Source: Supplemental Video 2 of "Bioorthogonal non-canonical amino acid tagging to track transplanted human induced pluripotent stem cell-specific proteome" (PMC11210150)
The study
The authors make an hiPSC line, L274G-hiPSC, by lentiviral transduction with a mutant mouse methionyl-tRNA synthetase and mCherry, so that proteins made by these cells can be labelled and tracked, and they characterise the line and cells derived from it.

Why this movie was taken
It belongs to the description of cultures put through a cardiomyocyte differentiation protocol (CHIR99021, then IWP-4). It is a single-panel view of a living culture in vitro. Red is most likely mCherry, co-expressed with the synthetase from the EF1α promoter; the file does not label the channel. The printed clock runs from 00:00:00 to 00:00:29, read here as seconds. No scale is given.

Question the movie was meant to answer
How do the cells in the differentiated culture behave over the recording, and where in the field?

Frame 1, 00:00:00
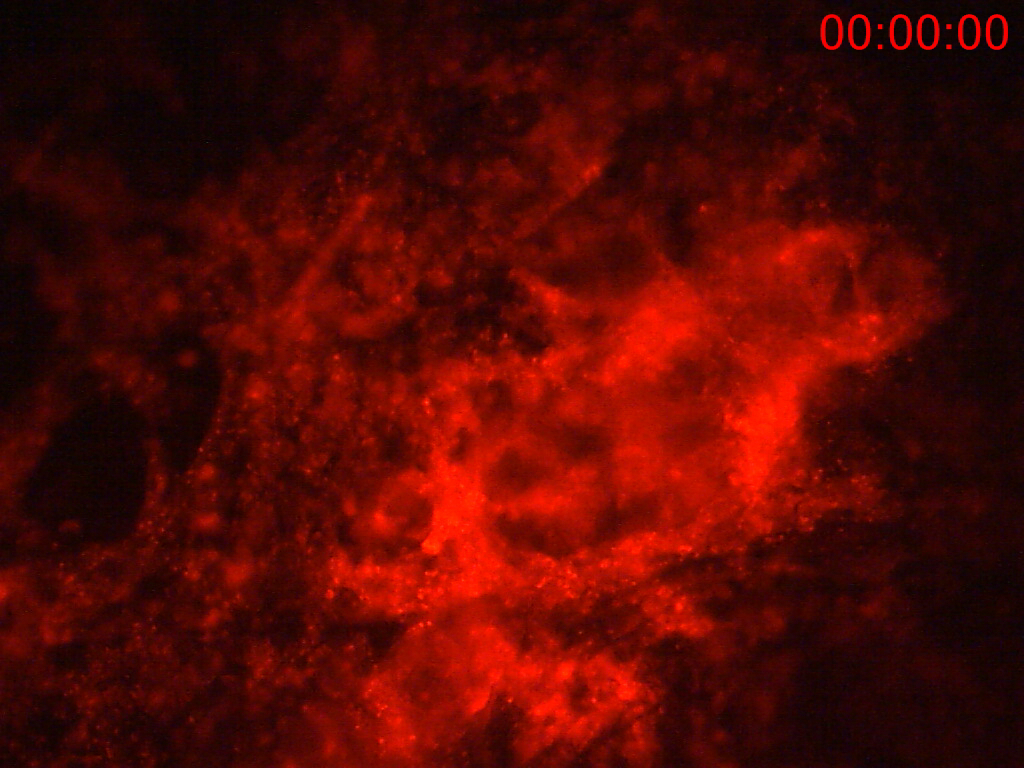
The culture is probably a sheet of engineered hiPSC derivatives taken through cardiac differentiation, in which activating Wnt with CHIR99021 pushes cells toward mesoderm and blocking it with IWP-4 then favours cardiac fate. Such cultures usually mix cardiomyocytes with stromal and other non-muscle cells. In cardiomyocytes generally, an action potential opens L-type calcium channels, calcium release from the sarcoplasmic reticulum activates the sarcomeres, and calcium reuptake lets them relax; gap junctions spread the beat, so coupled cells contract together and tug on passive neighbours. The recording can test whether these cells move rhythmically, and whether as one patch or several.

The signal is most likely mCherry, which reports the transgene and not cardiac identity, because EF1α is active in most cell types. Cells still express it after differentiation, most strongly in a thick, multilayered mass with bright ridges around dimmer pockets, while thinner surrounding tissue is weaker; stacked cells would add their light, so brightness need not mean higher expression per cell. Elongated strands suggest aligned or stretched cells, and the scattered puncta may be mCherry in lysosomes, or debris. Two smooth-edged dark openings beside the mass are probably gaps in the sheet or non-expressing areas. A single frame cannot show whether anything is contracting.

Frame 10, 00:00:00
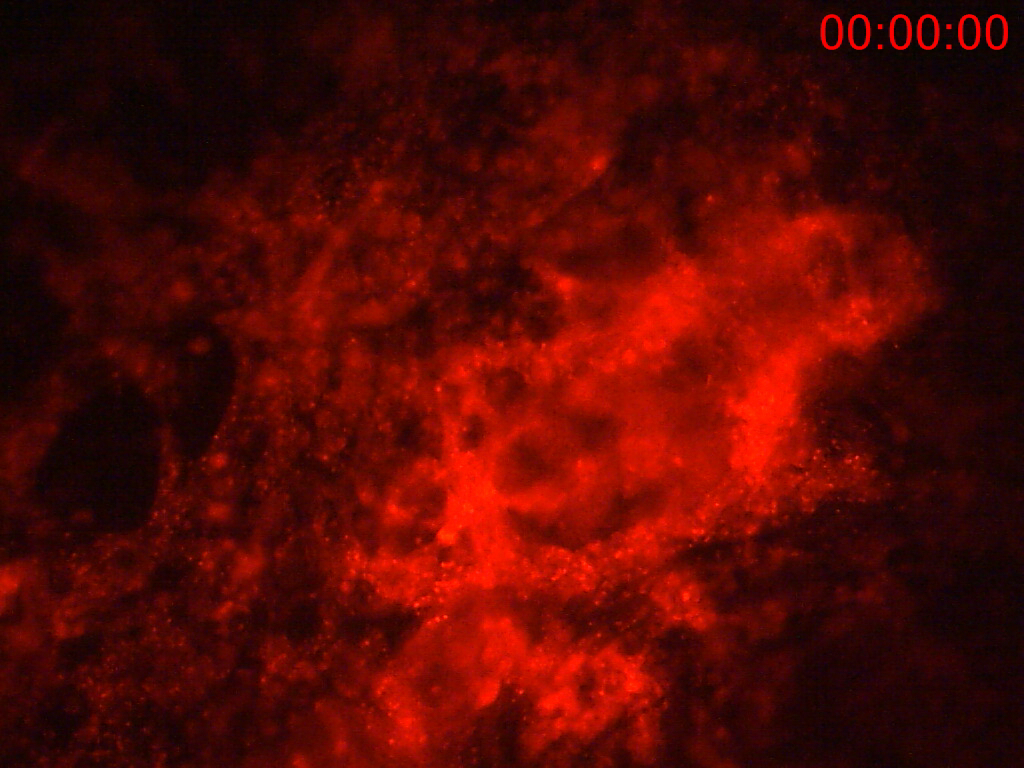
The thick mass is actively shortening, most likely as its cardiomyocytes contract together. In the first quarter second the far ridge and outer lobe are drawn further toward the openings while the inner ridge and pointed upper border swing the opposite way, so the span between the ridges narrows by about 4%. Opposed movement of the two sides argues against simple stage drift and is far too fast for crawling or growth.

The neighbouring sheet and its openings swing toward the mass about as far as the inner ridge does. The mass may be tugging attached tissue, but the sheet could also be recoiling from a contraction of its own if the recording began just after a beat had started; its part farthest from the mass expands by about 3% here, which either explanation allows. Pockets inside the mass also change outline, and a nearby strand fades, probably because the tissue tilts or moves in depth, so this is not evidence of changed mCherry.

The span reaches its shortest within about 0.3 s and is then held, with both ridges shifting together toward the far side and no release yet. Sarcomere-driven contraction is the likeliest cause, but rhythm and the site of initiation remain untested.

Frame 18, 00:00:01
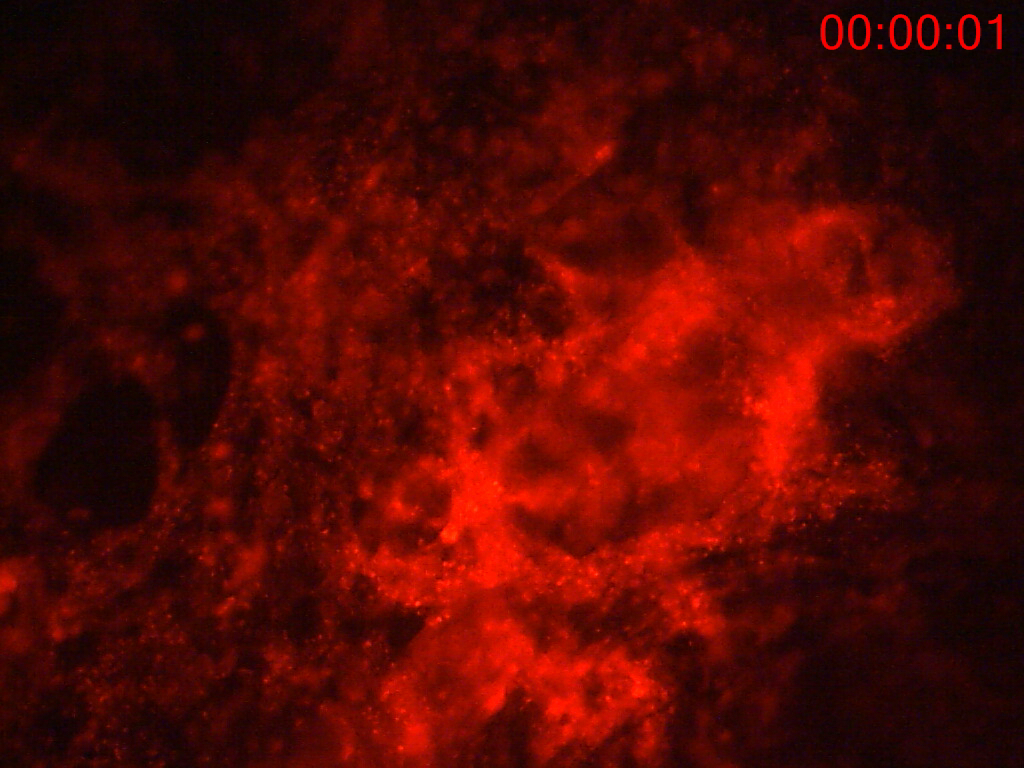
The thick mass is now lengthening again, which fits cardiomyocytes relaxing as calcium is pumped back into the sarcoplasmic reticulum and the sarcomeres let go. The far ridge and outer lobe spring outward, most of it within about a quarter second, while the inner ridge shifts the same way only about a quarter as far, so the span between the ridges widens by roughly 4%. The ridge moves little at first, then faster, and slows as the interval ends, as expected if stretched tissue recoils once force falls.

Release is uneven across the field. The sheet and the mass re-expand first, while tissue above the mass lengthens later; meanwhile the upper border, outer lobe and openings are swung toward that tissue and begin to swing back by the end. Muscle there, and probably beyond the far ridge, may still be shortened and pulling on cells that have already let go. The whole field is therefore not simply drifting. Strands near the upper border change sharpness, probably by moving in depth.

This strengthens the case for contraction and relaxation, but one partial cycle does not yet show a rhythm.

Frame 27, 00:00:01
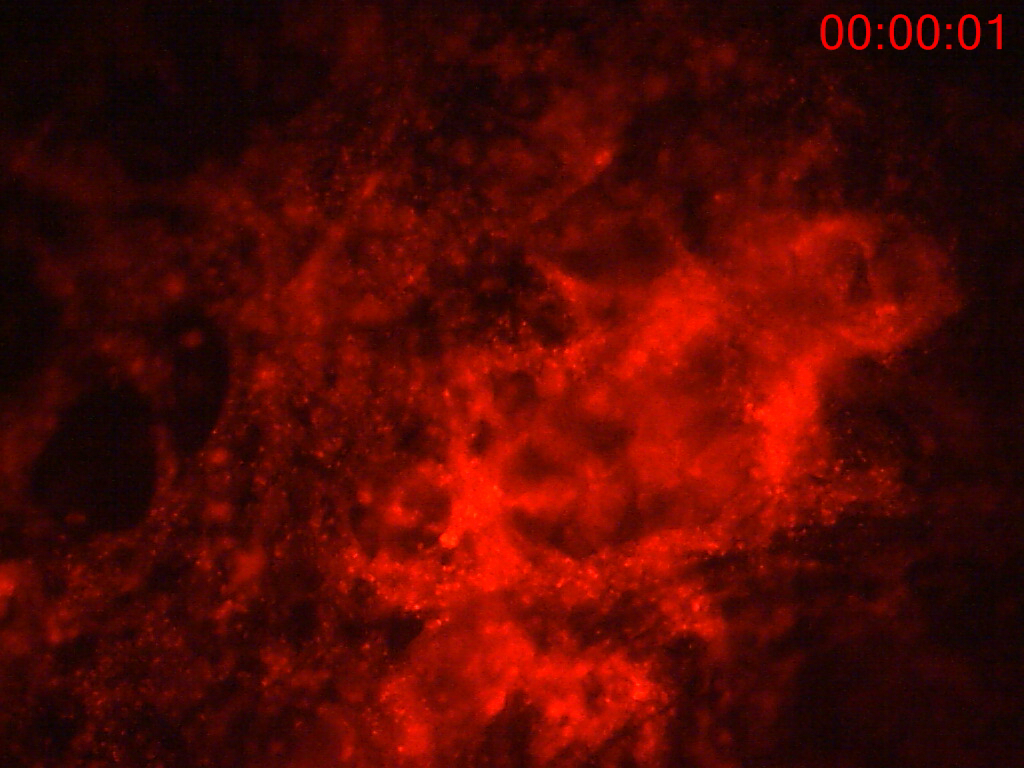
The culture appears to be in the slow tail of relaxation, with no new beat starting. The mass has almost regained its length: its far ridge and outer tip creep slightly further outward while the inner ridge stays nearly in place sideways, so the span between the ridges widens by only about half a percent, much less than in the previous interval. Slowing recoil of this kind would be expected once most crossbridges have detached and the cells and matrix settle viscoelastically toward rest.

Most of the remaining movement is the reverse of the earlier upward swing. The upper border, outer lobe and the openings all settle back together toward the lower part of the mass, which itself moves much less. If muscle in the tissue above was still pulling at the end of the last interval, it has now let go too. The movement slows steadily through the interval.

The quiet phase fits diastole between beats, but only a second contraction would show rhythm.

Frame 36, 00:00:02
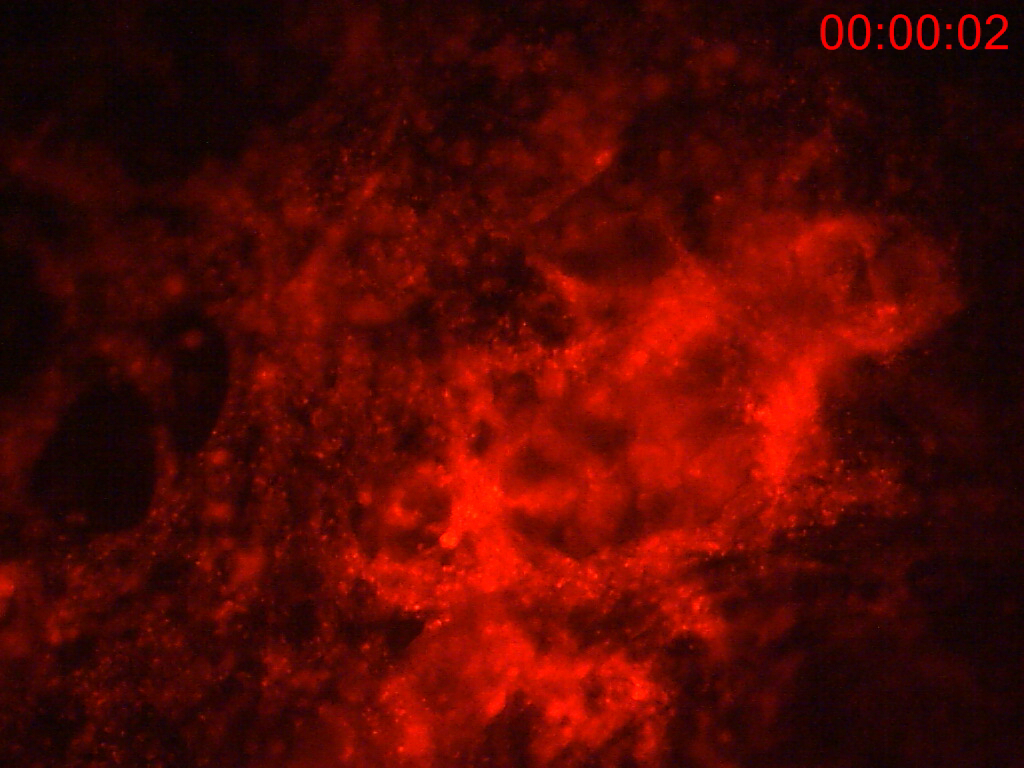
The mass is now at rest between contractions: the slow outward creep of the last interval has essentially stopped, and no new shortening begins. The far ridge, the inner ridge and the outer lobe keep their spacing, and the pockets between them hold their outlines. This supports the earlier reading of a slowing relaxation tail. If these are cardiomyocytes, cytosolic calcium is probably low and few crossbridges are attached, while any pacemaker-like cells drift toward threshold. None of that can be seen with mCherry, which reports neither calcium nor voltage.

The sheet around the two openings and the strands above the mass are equally still, so no second patch is visibly beating on its own in this pause. Sheet and mass coming to rest together fits one coupled beat across the field, but does not tell whether the sheet contracts or is only carried, and a slower or weaker independent patch could also be resting now. Rhythm still depends on seeing another contraction.

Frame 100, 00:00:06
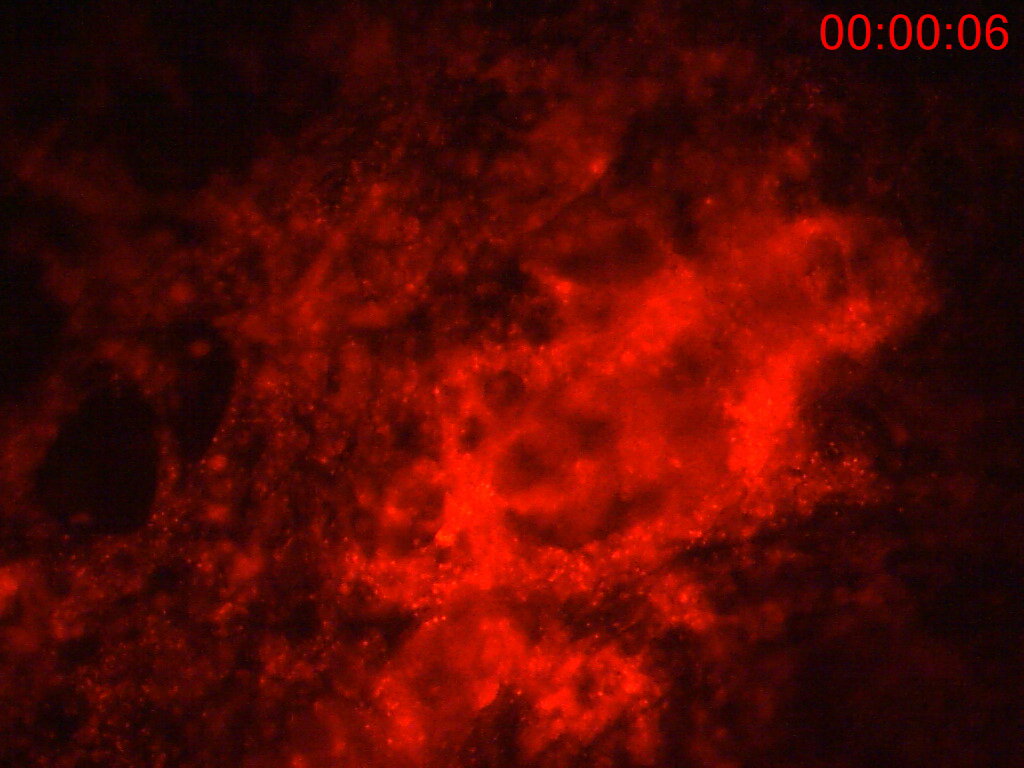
The culture contracts twice in this interval, repeating the shortening seen at the start, which makes coupled, rhythmically active cardiomyocytes the best reading. The first contraction begins near 2.7 s and lets go around 4 s; the tissue then rests from about 4.5 s until another starts near 5.9 s, and at 6.6 s the mass is held short. Such abrupt onsets after rest are expected when action potentials trigger calcium release across coupled cells.

Each beat crosses the field in order. The sheet beside the openings moves and shrinks first and draws the mass toward it, so the mass is briefly stretched by about 2%. The far ridge starts roughly a tenth of a second after the sheet and jerks the same way; then the inner ridge and openings swing back, leaving the span between the ridges about 4% shorter than at rest. A passive sheet tugged by the mass would lengthen, not shorten and lead, so the sheet probably contains contractile cells, although tilt in depth could mimic some shrinkage.

Excitation may therefore arrive from the openings' side, possibly from outside the field. Motion does not record voltage, and in other hiPSC cardiomyocyte sheets contraction did not always follow the electrical order (PMC7511828). The opening frame matches the early pulled state, so recording began just after a beat's onset. Two onsets a little over 3 s apart do not establish regularity.

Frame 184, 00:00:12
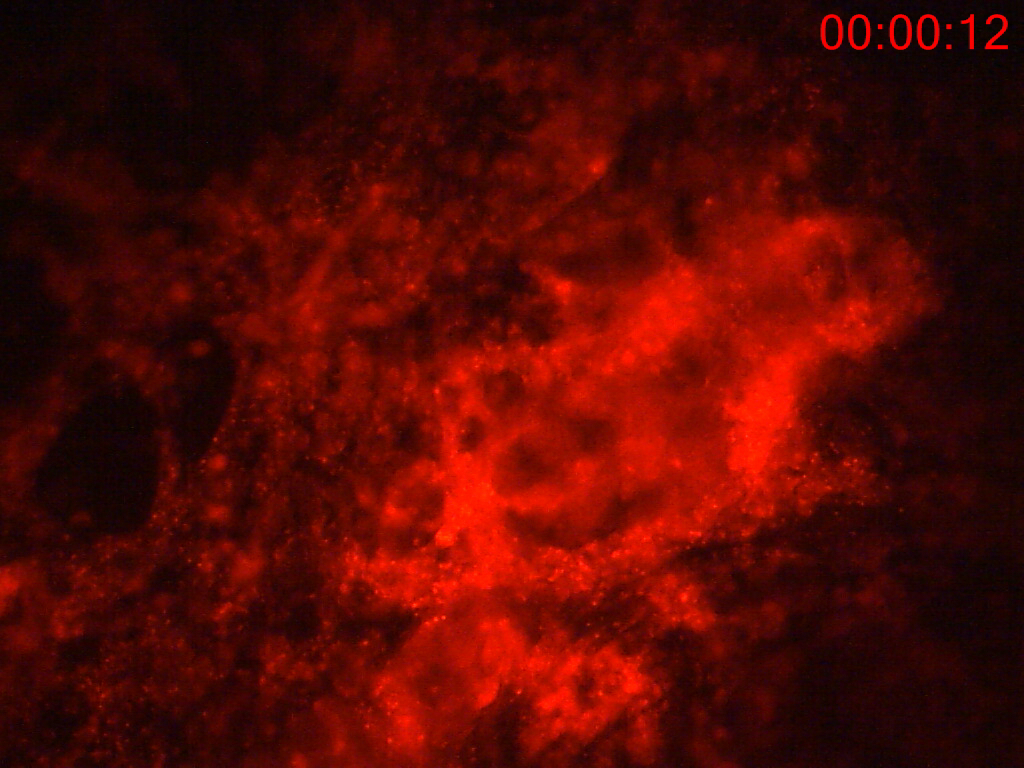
The culture keeps beating, with two more contractions starting near 9.0 and 11.5 s, which strengthens the cardiomyocyte reading. After the last beat the tissue settles by about 7.7 s and rests for a little over 1 s; after the next it rests for only about 0.7 s. Within each beat the mass stays short for about 0.9 s. Its far ridge and outer lobe creep outward during that hold, then spring out within about a quarter second and settle slowly. Rapid shortening, a hold and a release with a tail fit synchronous calcium release, then slower calcium reuptake and tissue recoil.

The interval between beats falls from about 3.1 to 2.5 s, mostly by losing rest while the contraction itself hardly changes. This could mean faster pacemaker firing in immature cells, but no voltage is recorded.

The mass returns to nearly the same shortened shape as at 6 s, with pockets and mCherry signal essentially unchanged, so its attachments appear elastic and show no visible lasting deformation. The sheet beside the openings again shortens before the mass, and the far ridge follows about a tenth of a second later. One contraction passing across the field fits this better than a single beating patch dragging passive tissue; no region beats on its own.

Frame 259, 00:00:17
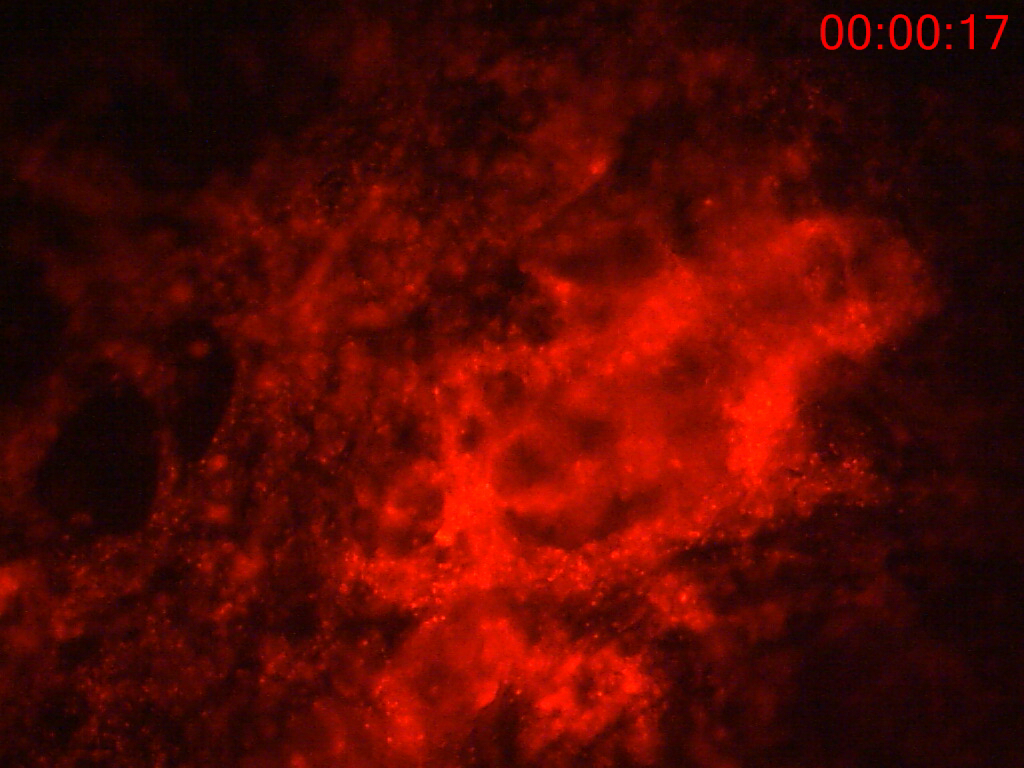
The coupled cardiomyocytes keep beating without visible fatigue, with contractions starting near 14.1 and 16.6 s. Both intervals are about 2.5 s, like the previous one, so the pace is now steady and faster than the roughly 3 s of the earliest beats. The tissue rests for about 0.6-0.7 s between them.

The mass keeps its shortening for about 0.9 s and then lengthens mostly within about a quarter second, as in earlier beats. A short-lived hold would fit calcium staying high enough to keep crossbridges cycling before reuptake releases them, though no calcium is measured.

The mass again reaches almost the same shortened outline, with its pockets and likely mCherry signal unchanged, as expected if the same coupled cells are recruited each time. The order also repeats: the sheet beside the openings moves first, the mass follows, and the far ridge starts about 0.12 s after the sheet. So constant a sequence suggests a fixed direction of activation, although unequal attachment or delay between excitation and shortening could shape it too. No second patch beats independently.

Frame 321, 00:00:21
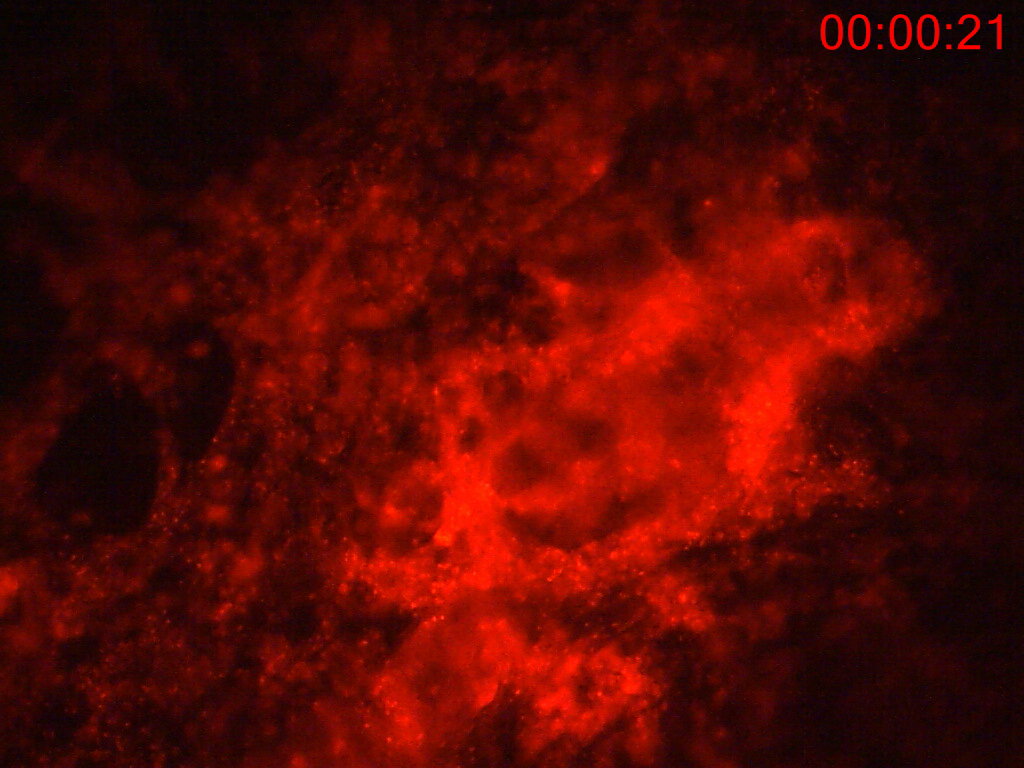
The mass and sheet, still best read as coupled cardiomyocytes, beat faster and return to almost the same shortened state, with no sign of fatigue. Contractions start near 18.7 and 20.7 s, so the intervals shorten to about 2.1 and 2.0 s. The gain comes from rest: only 0.2-0.3 s separates the end of settling from the next onset, and the tissue is still creeping outward when it is recruited again. The shortened phase stays near 0.9-1 s. Faster pacemaker firing with little change in contraction would look like this.

The mass holds its shortening, then its far ridge and outer lobe spring outward within about a quarter second and settle more slowly. Slow calcium reuptake and elastic recoil could both contribute to the tail, and the next beat now cuts that tail short.

Its pockets, the neighbouring openings and the likely mCherry signal look essentially unchanged at the shortened state, consistent with reversible deformation. The inner ridge ends less displaced than the far ridge because it has already swung back from the first pull toward the openings, so its smaller shift does not show weak contraction there. The sheet again leads the far ridge by about a tenth of a second; no second patch beats independently.

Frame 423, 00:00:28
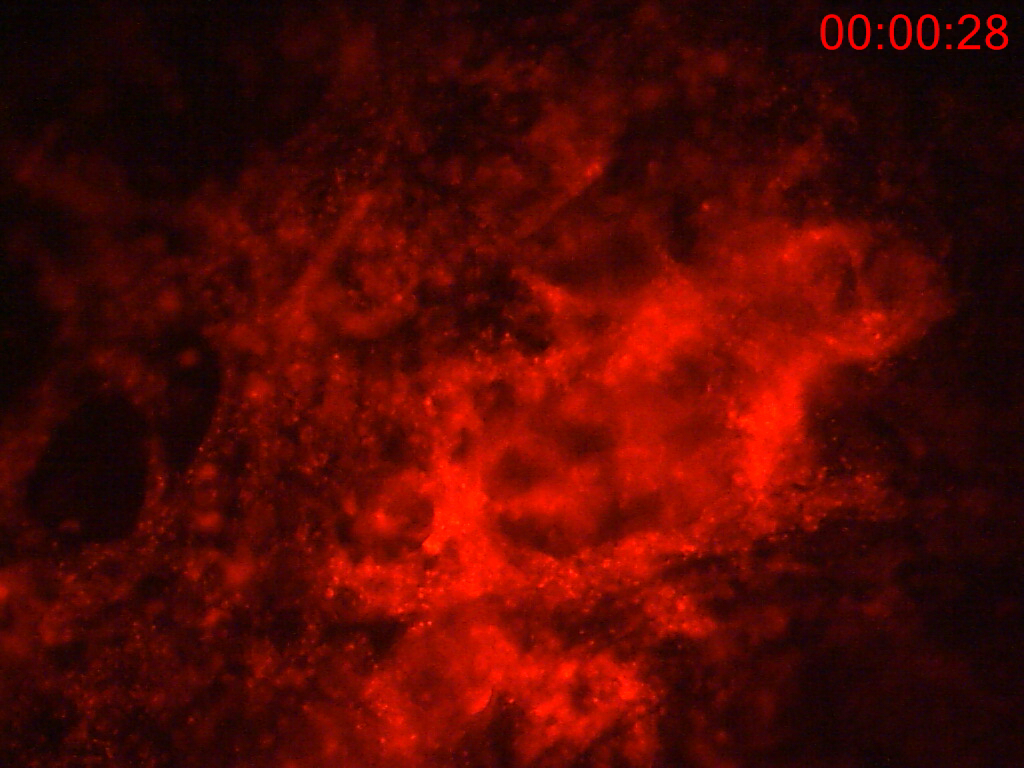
The culture, still best read as coupled cardiomyocytes, is about 0.2 s into another contraction near the end of the recording. Contractions begin near 23.1, 25.4 and 27.9 s. The intervals of 2.3-2.5 s are slightly longer than the 2.0 s just before, because the rest between beats has lengthened again to about 0.4-0.5 s, which would fit pacemaker firing easing a little.

The beat is caught while it crosses the field. The sheet beside the openings has shrunk by about 8% in area and is close to its shortest, having moved first; the mass has been carried toward the openings and is only beginning to shrink, and tissue beyond the far ridge is still stretched by about 3%. Both ridges are shifted toward the openings by similar amounts, so the span between them is near its resting length.

The mass is therefore longer now than at 21 s because the contraction has not yet developed there, so the difference does not show a weaker beat. Tissue stretched before it shortens, ahead of tissue already contracting, fits sequential activation from the openings' side. The pockets and mCherry distribution persist, and the sharper strands probably reflect depth changes as tissue deforms. No second independent beating patch is clear, and the trigger may lie outside the field.

